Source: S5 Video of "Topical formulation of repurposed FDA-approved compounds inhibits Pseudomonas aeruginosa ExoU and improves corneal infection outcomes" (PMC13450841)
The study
The authors look for approved drugs that inhibit ExoU, a phospholipase that the bacterium injects into host cells, and test them in enzyme assays, cultured cells and infection models. One test is a live-imaging screen of clinical keratitis isolates carrying either exoU or exoS, the gene for a different injected toxin.

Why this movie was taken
It is an example of infection with one exoU-positive clinical isolate, 48386. Human corneal epithelial cells (HCE-T) at about 80% confluence were infected at 10 bacteria per cell; the caption names no inhibitor. Single panel, widefield 5x, overlay of oblique transmitted light (grey), calcein-AM (green, live cells) and, by its usual colour, ethidium homodimer (red, cells with damaged membranes). One image every 0.5 h; the caption says over 4.5 h, but the file has 17 frames and a methods table says 8 h, so the total time is unsure. No clock or scale bar is visible; display scaling is not stated.

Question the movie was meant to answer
How do the shape, calcein signal and ethidium staining of the cells behave over time during infection with this isolate?

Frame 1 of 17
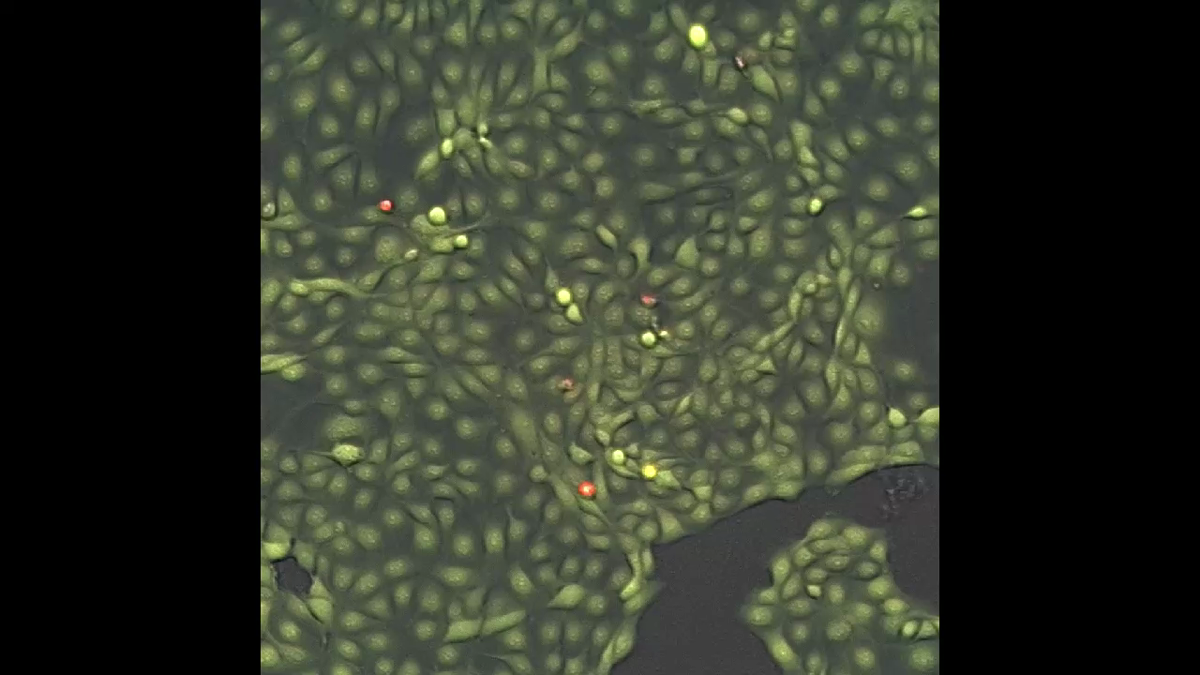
These human corneal epithelial cells form a still largely intact living sheet, which serves as a simplified stand-in for the barrier that *Pseudomonas* must breach in keratitis. Flattened polygonal cells press against their neighbours, spread thin at their margins and thick over the nucleus, so calcein looks brightest at each cell centre. The sheet has a smooth free edge facing bare substrate, with a separate island of cells beyond it, consistent with about 80% confluence.

Calcein-AM becomes fluorescent only after esterases inside the cell cleave it, and an intact membrane retains the product; ethidium homodimer reaches nucleic acids only once that membrane fails. Nearly every cell holds calcein, and only a handful of small, compact cells carry ethidium, probably background death from culture rather than infection. The scattered round, calcein-bright cells are still sealed and may be dividing or loosely attached. One cell shows both signals, perhaps caught as its membrane fails, or two overlapping cells.

Bacteria cannot be resolved here. From other work, *P. aeruginosa* injects ExoU through its type III secretion needle, and host ubiquitin activates it to cleave membrane phospholipids. The movie tests whether, and in what order, cells lose shape, calcein and membrane integrity.

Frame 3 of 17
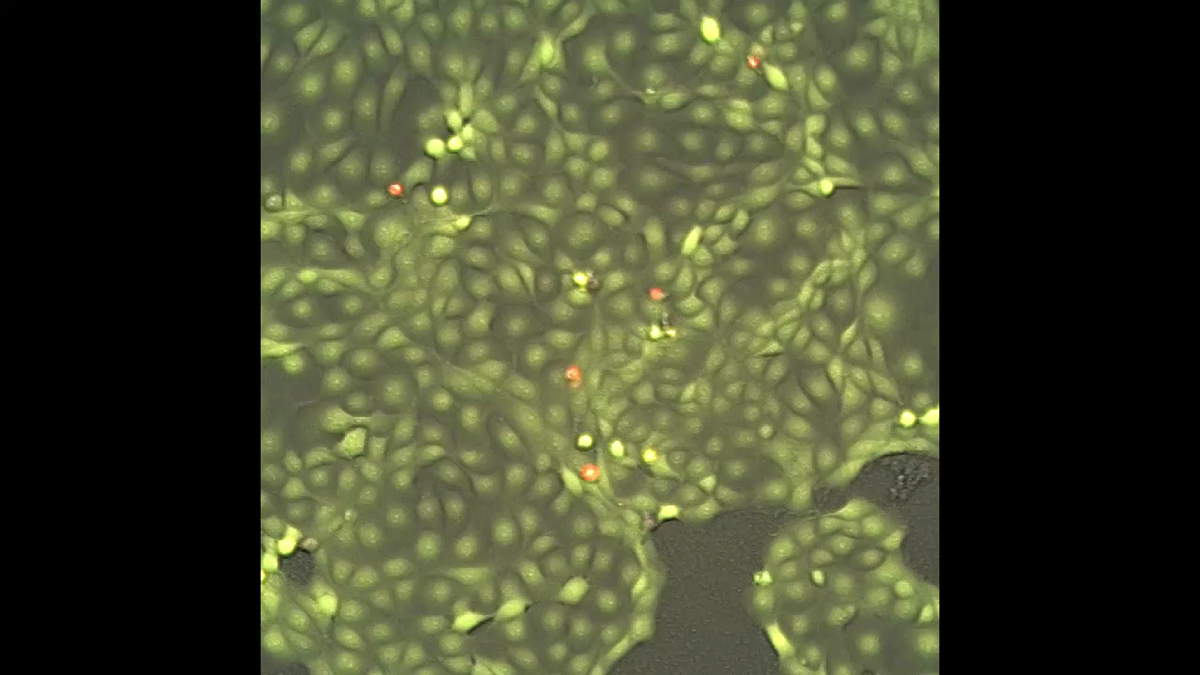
Across roughly the first hour, the epithelium still behaves as a living, motile sheet, but the first few rim cells have begun to fail. The facing margins of the main sheet and the island advance into the gap and nearly meet at its narrowest point, so these cells can still extend and move much as they would to close a wound.

Some cells at the small hole and the free edge have become compact and calcein-bright. By the end of the hour, one cell on the hole's rim and one at a notch in the free edge have shrunk to grey remnants without calcein, so damage starts at exposed margins. One of the round pair mid-sheet now looks lobed beside dark debris. Pulled-in cytoplasm concentrating calcein would explain the bright cells, though division or ordinary turnover could account for some. The general calcein rise probably reflects continued esterase cleavage, although the bare substrate brightens too, before any widespread leakage.

The ethidium-positive cells are the same few as at the start, supporting background death, and the emptied rim cells have not yet joined them. The cell with both signals keeps both, which makes overlap or slow leakage likelier than a membrane caught rupturing. Any ExoU delivered so far has not visibly permeabilized the sheet's interior.

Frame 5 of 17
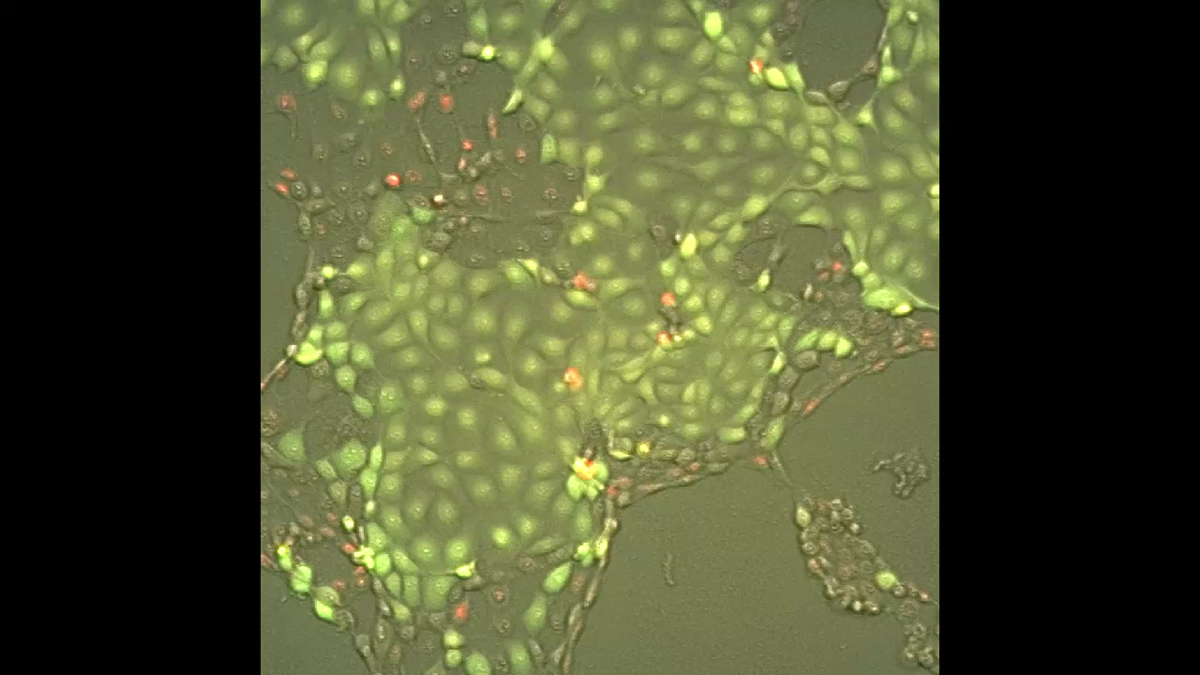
Membranes are now failing across much of the epithelium, and death spreads mainly as patches from free edges and new holes. First, rim cells of the sheet and island pull in their thin margins, turn compact and calcein-bright, and on the island push out knobbly blebs while still holding calcein; within about another half hour, most of those rims and nearly the whole island have lost calcein. The island has shrunk into rounded, grainy remains, tethered to the sheet by a thin strand where the two had just met. In HeLa cells, ExoU causes rounding and then blebbing before the membrane lets dye in (PMC4111512), the same order as here. The lobed mid-sheet cell has also exchanged calcein for ethidium, which supports reading its shape as injury.

Many emptied cells carry only faint ethidium, so calcein escape apparently precedes strong nuclear staining. This fits phospholipase damage to the plasma membrane, although this movie cannot assign it to ExoU. In airway epithelia, *P. aeruginosa* binds and intoxicates cells more readily at wound edges, where basolateral membrane is exposed (PMC10062669), which probably explains the pattern; local bacterial growth could too. Interior cells with intact neighbours mostly remain sealed.

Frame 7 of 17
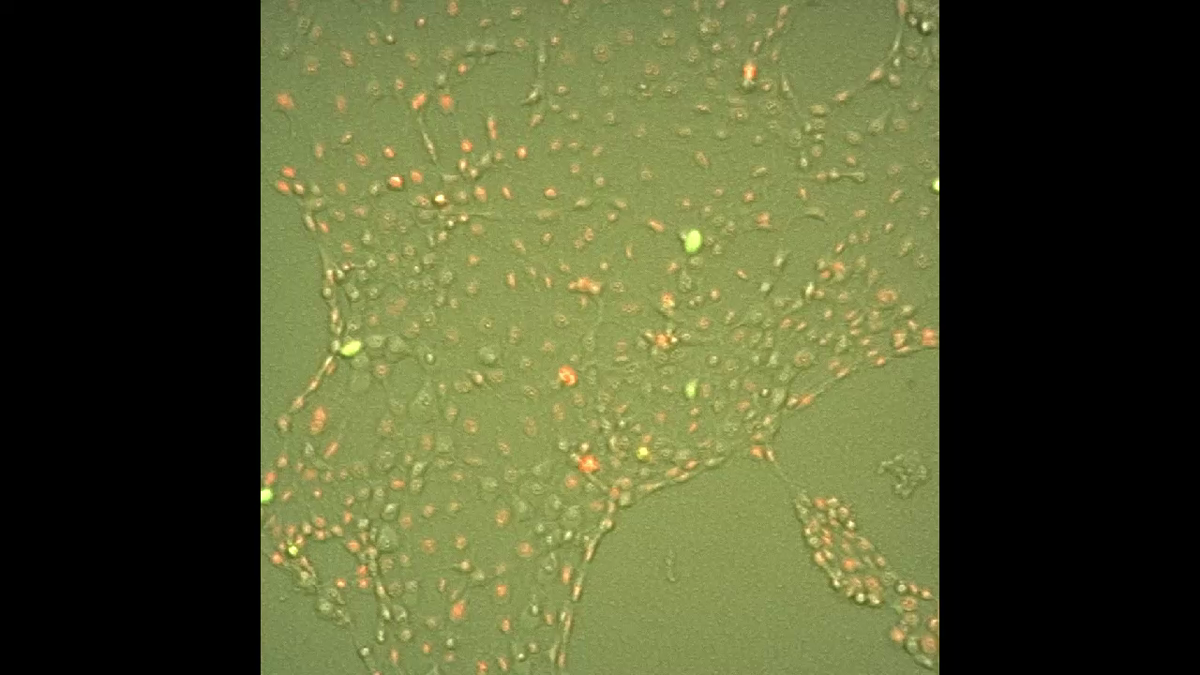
The epithelium has now collapsed as a living barrier: within about half an hour, nearly all the interior cells lost calcein, and a few late holdouts followed in the next half hour. The edge pattern therefore marked a head start, not lasting protection for cells with intact neighbours. Bacterial growth, loosened junctions exposing basolateral membrane, or a shared toxin threshold could each explain the near-synchrony.

Ethidium again lags: most newly emptied cells first showed little, and many nuclei, though not all, stained about half an hour later. Membranes probably leak small calcein before enough dye binds nuclear DNA to show. The background brightens as calcein leaves the cells, consistent with its release into the medium, though display rescaling could contribute.

Dead cells mostly stay in place as thin remnants around compact nuclei, so lysis precedes any wholesale detachment. A few compact calcein-bright cells remain sealed, perhaps from less toxin delivery.

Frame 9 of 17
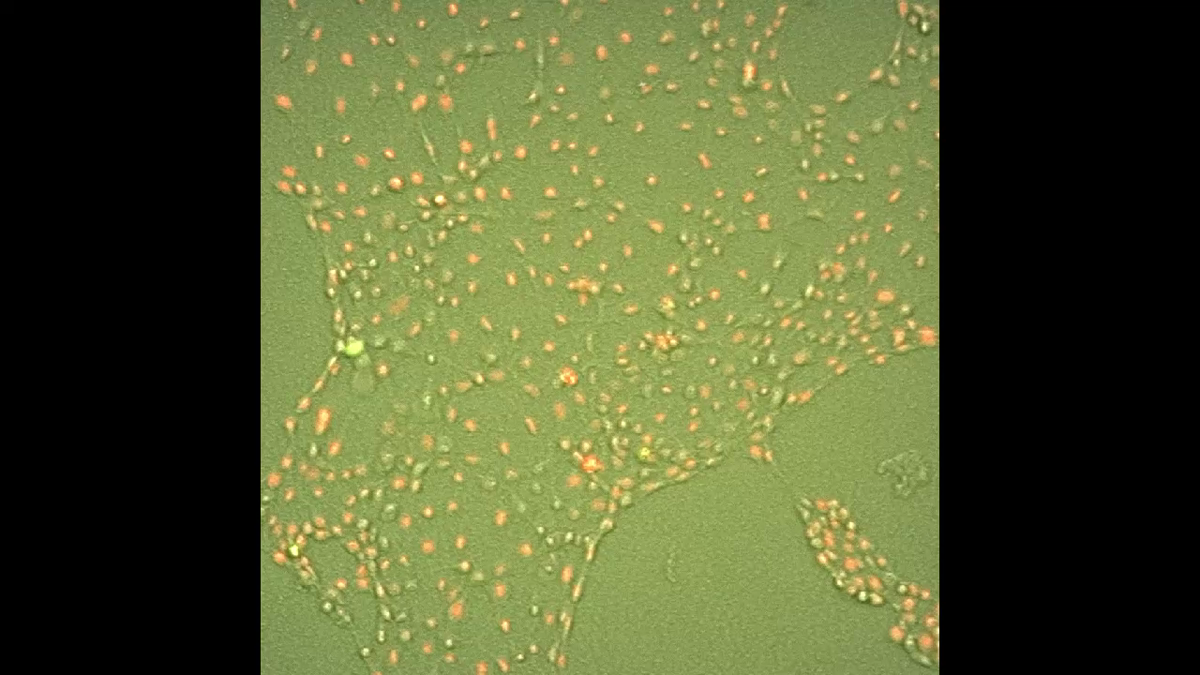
The last holdouts are now dying one by one, so their survival was mostly a delay rather than resistance. The brightest mid-sheet cell empties within the first half hour and leaves a grainy remnant; another interior cell and those at the margins of the view lose calcein in the next. One compact cell at the sheet's free edge still holds calcein, though it is paler and rounder, and a couple of tiny cells with mixed signal persist. Later or smaller toxin delivery would explain this staggered tail, but delivery is not visible here.

In the cells already emptied, ethidium keeps accumulating: many nuclei that were barely stained are now clearly labelled, supporting the lag noted earlier. Nuclei that were already stained gain roughly 1.7 times more ethidium signal while their stained area stays about the same, so this is mainly continued dye binding rather than condensation. Some late-staining, grainy nuclei do round up into smaller bodies, and the pale cytoplasm around many has shrunk away, probably by passive collapse after lysis. Some remnants still stain weakly, perhaps because dye entry or DNA accessibility varies. Most corpses stay anchored, preserving the sheet's outline without a living barrier.

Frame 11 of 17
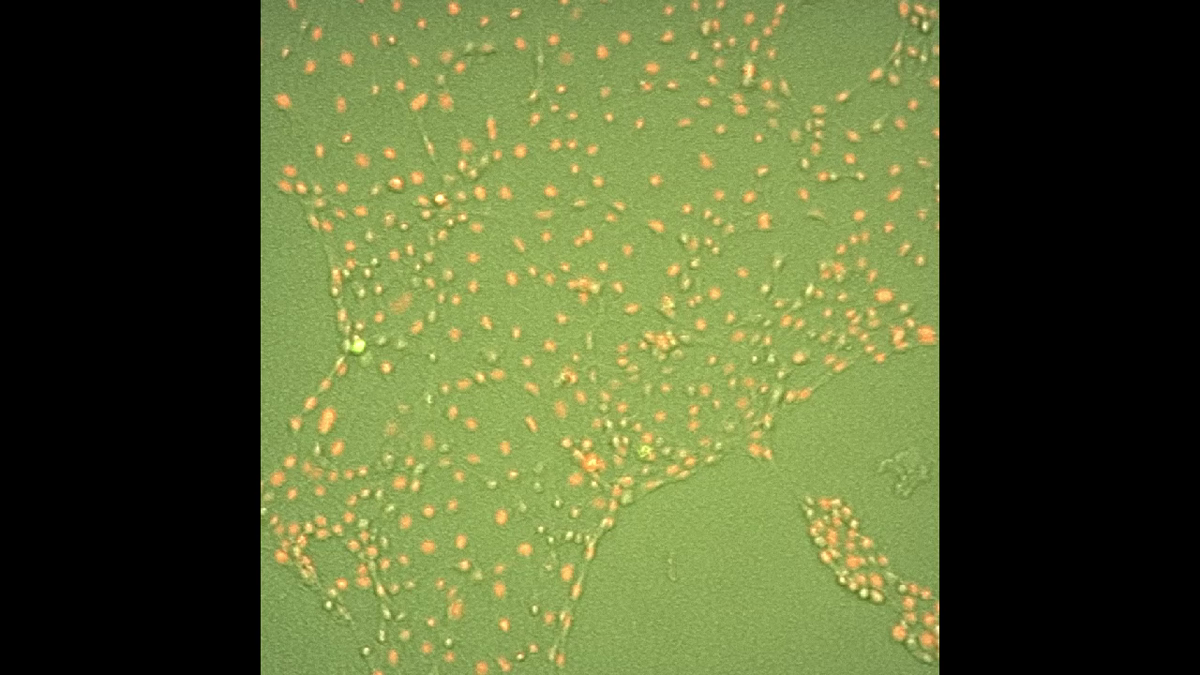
The epithelium is past its wave of killing, and only isolated survivors remain to fail. The small mixed-signal cell beside the hole in the sheet stays bright for the first half hour, then loses calcein in the next. The rounded cell at the free edge still retains calcein, so its membrane is probably sealed, while the pale, balloon-like body beside it fades away, perhaps a bleb or dead neighbour dispersing.

Among the corpses, ethidium staining is now more uniform and the ghostly cytoplasm fainter, consistent with continued dye entry and breakdown. One of the brightest ethidium-stained clusters mid-sheet dims abruptly, possibly through loss of debris or DNA. Cells along part of the free edge shift slightly inward together, probably passive recoil of attached remnants rather than migration.

The background keeps brightening with little cellular calcein left to release, so earlier leakage alone cannot explain it; extracellular cleavage of calcein-AM or display rescaling probably contributes.

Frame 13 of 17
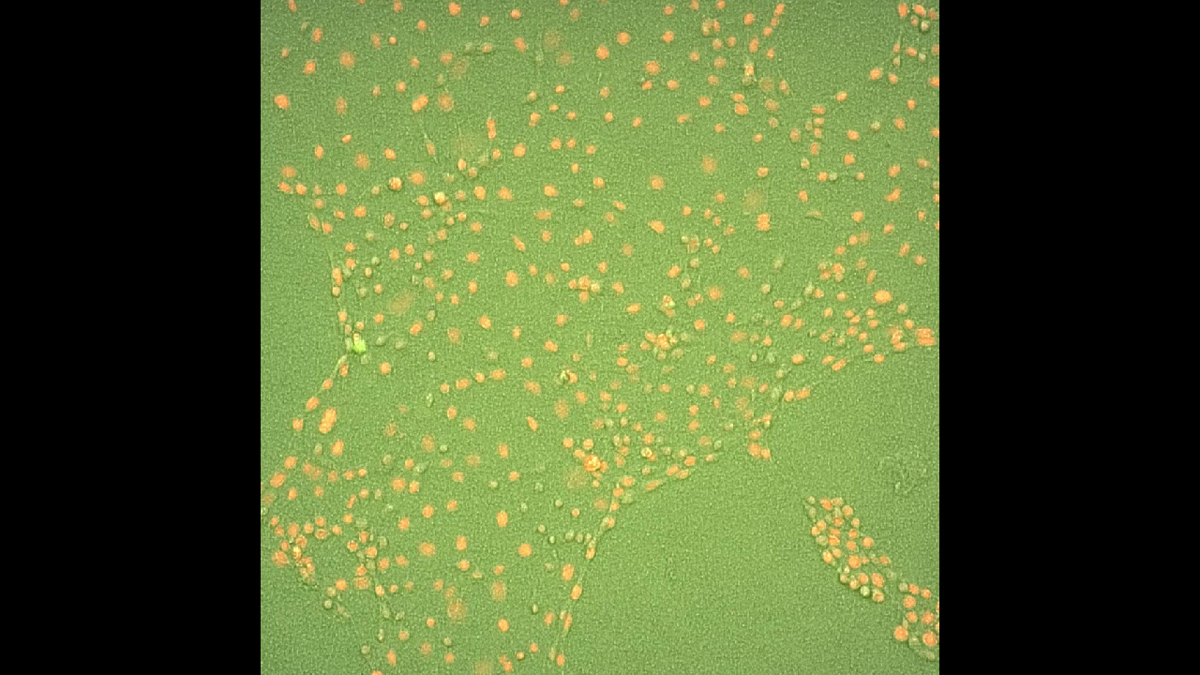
The dead epithelium is now starting to lose its nuclei. At scattered sites across the sheet, a compact ethidium-stained nucleus spreads within half an hour into a larger, paler cloud, and several more do so in the next, while neighbours a cell or two away stay sharply defined. Simple defocus of the whole field is therefore unlikely. Probably the nuclear envelope has failed and stained chromatin is swelling out, although a nucleus lifting off the substrate would look similar. This makes DNA loss a more plausible reason for the earlier dimming of the mid-sheet cluster.

The last calcein is nearly gone. A small mixed-signal cell near the lower free edge fades and then empties. The rounded edge survivor stays round at first, then turns irregular beside an ethidium-positive body; it still holds calcein, so it is not completely emptied.

Cell outlines and the island's strand fade abruptly against a grainier background. Bacterial growth could contribute, but a focus change is likelier, so strand breakage cannot be inferred.

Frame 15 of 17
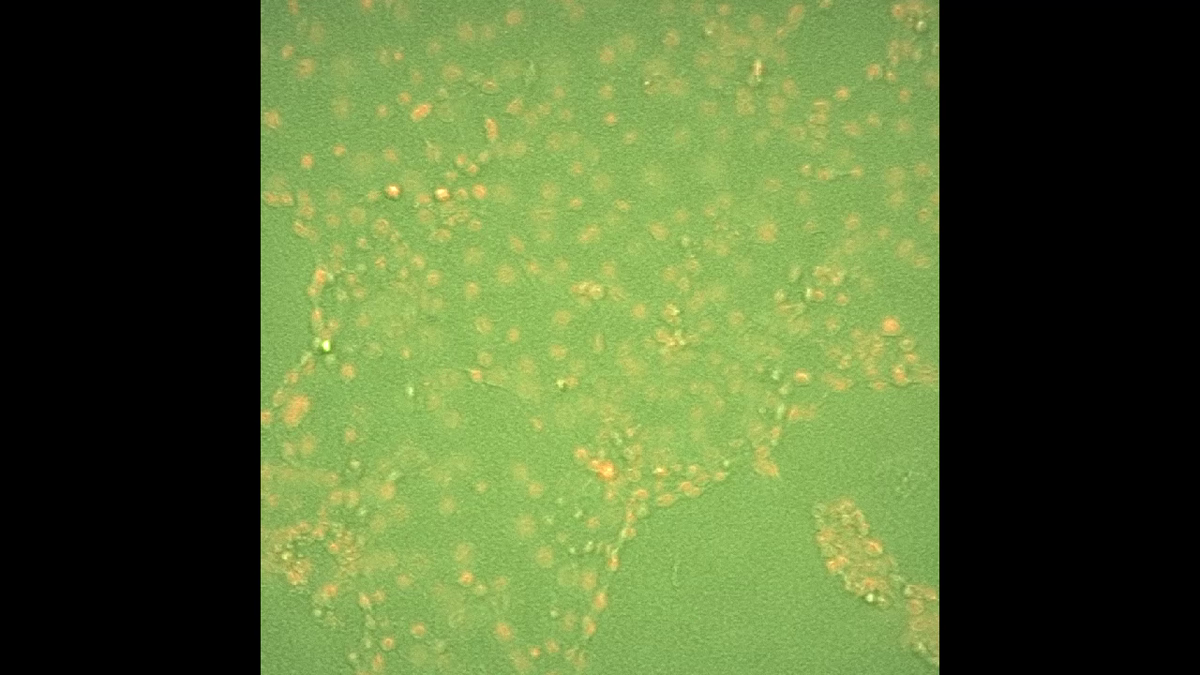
The dead epithelium is now breaking down as a structure: its nuclei are losing their contents and its anchorage is loosening. The nuclear spreading that began at scattered sites becomes general. Within half an hour many ethidium-stained nuclei are broader and paler, and by the next many are faint halos or hard to find. Chromatin is probably swelling and dispersing, perhaps with nuclease digestion.

The overall softening makes defocus harder to exclude than the last note suggested. Still, the island keeps a crisp granular texture while its separate nuclei blur into one mass, and two ethidium-bright remnants in the sheet stay sharp, so blur alone is unlikely.

Parts of the sheet's rim shift outward into bare substrate, unlike the earlier inward recoil, while interior landmarks move less. With no living sheet left, this is probably passive slackening or lifting; bacterial proteases digesting attachments could contribute, but cannot be seen here.

The edge survivor has shrunk to a tiny calcein-bright speck, more likely a sealed fragment than a healthy cell.

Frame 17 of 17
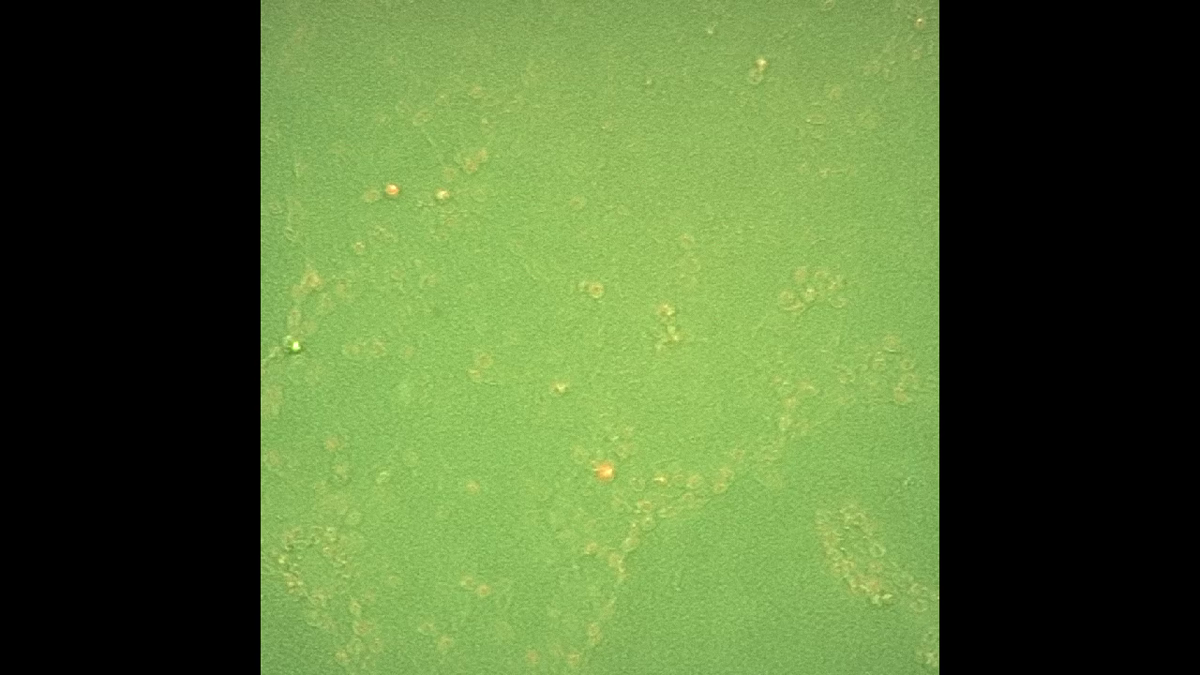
The dead epithelium is now losing most of its stainable DNA, leaving a sparse skeleton of cell ghosts. In the first half hour, many nuclei become hollow, faintly stained rings; in the next, most interior nuclei vanish. The remnant outlines sharpen briefly as the whole field turns grainy, probably a focus shift like the one about an hour and a half before, but at that earlier grainy moment the nuclei were solid and strongly stained, so focus cannot be the main cause of the loss. Chromatin dispersal or digestion, perhaps by nucleases, is likely, though detachment could remove some nuclei and the brighter background hides faint ones.

Ghosts persist mainly in the island, along the rims and in clusters, where corpses are packed more tightly. A few mid-sheet bodies still hold ethidium. The rim bearing the tiny calcein speck slides further outward while mid-sheet landmarks stay put, so its anchorage is failing locally. That speck still holds calcein, so it is probably a sealed fragment.

Overall, cells contracted, lost calcein, gained ethidium and then lost it, so low ethidium this late does not mean survival. The sequence fits ExoU-like membrane lysis, but without a toxin-deficient or inhibitor comparison it cannot prove the cause.

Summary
Cultured corneal epithelial cells keep calcein inside and ethidium out only while their plasma membranes hold. Known ExoU biology offers a route to failure: a toxin injected by type III secretion, activated by host ubiquitin, cleaves membrane phospholipids. Times assume 0.5 h per frame.

Through about 1 h the sheet stayed alive and its margins advanced into the gap, with only a couple of rim cells emptied. By 1.5 h rim cells had contracted and some had blebbed, and by 2 h many at free edges and holes had lost calcein. Most interior cells emptied by about 2.5 h and nearly all by 3 h, while ethidium staining trailed and levelled off only at about 5 h. Most corpses remained attached, so the barrier died before it came apart. A few holdouts emptied later. Isolated nuclei spread and paled from about 5.5 h, most from 6.5 to 7 h, and by 8 h most nuclear ethidium had gone, leaving ghosts and one tiny calcein-bright speck. If the caption's 4.5 h is right, these times shrink accordingly.

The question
The movie answers the descriptive question clearly for order, but only partly for timing and cause. Cells contracted, and some became calcein-bright and blebbed (frames 3 to 5), lost calcein from edges and holes and then almost everywhere (frames 3 to 7), gained nuclear ethidium with a lag (frames 5 to 11), and finally lost it (frames 12 to 17). Low ethidium in frame 17 therefore marks late breakdown, not survival. Rising background and unstated display scaling prevent reliable intensity measurements, and the total duration is uncertain. In the paired movie of the same assay (S6), probably the exoS-positive isolate, cells also round up but most keep calcein through all 17 frames. Contraction is thus shared, while rapid, near-total calcein loss distinguishes this infection. Two isolates can differ in more than one toxin, and no uninfected, toxin-deficient or inhibitor-treated comparison is shown, so the movie fits ExoU-driven lysis without proving it.

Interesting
1. Edge cells died first (frames 3 to 5). Exposed basolateral surfaces may favour toxin injection, as at airway wound edges (PMC10062669), though local bacterial growth could also explain it. In scratched HCE-T sheets given ExoU inhibitors, lysis was confined to cells bordering the scratch (PMC7886320), which also suggests edge vulnerability. I am confident of the pattern, less so of the cause. Imaging fluorescent bacteria with an injection reporter on patterned gaps, with and without loosened junctions, would separate these.

2. Calcein escaped before nuclei stained strongly (frames 5 to 11). Membrane damage may begin as a limited leak, or dye binding and detection may simply be slow; in HeLa cells a DNA dye crept in from the nuclear edge after blebbing (PMC4111512). I am fairly confident of the lag, but not of a graded leak. Single-cell traces with dyes of several sizes, plus detergent-lysed cells as a timing control, would test it.

3. Dead nuclei swelled and then lost ethidium (frames 12 to 17). Host or bacterial nucleases may digest chromatin, perhaps feeding bacteria or changing extracellular DNA. A few dead nuclei in the paired movie also spread into clouds, so this probably follows death rather than one toxin. I am confident of the staining loss, moderately of DNA loss; detachment, focus and background contribute. Late fixation with fresh DNA staining, supernatant DNA assays, and nuclease inhibitors or mutants would test it.

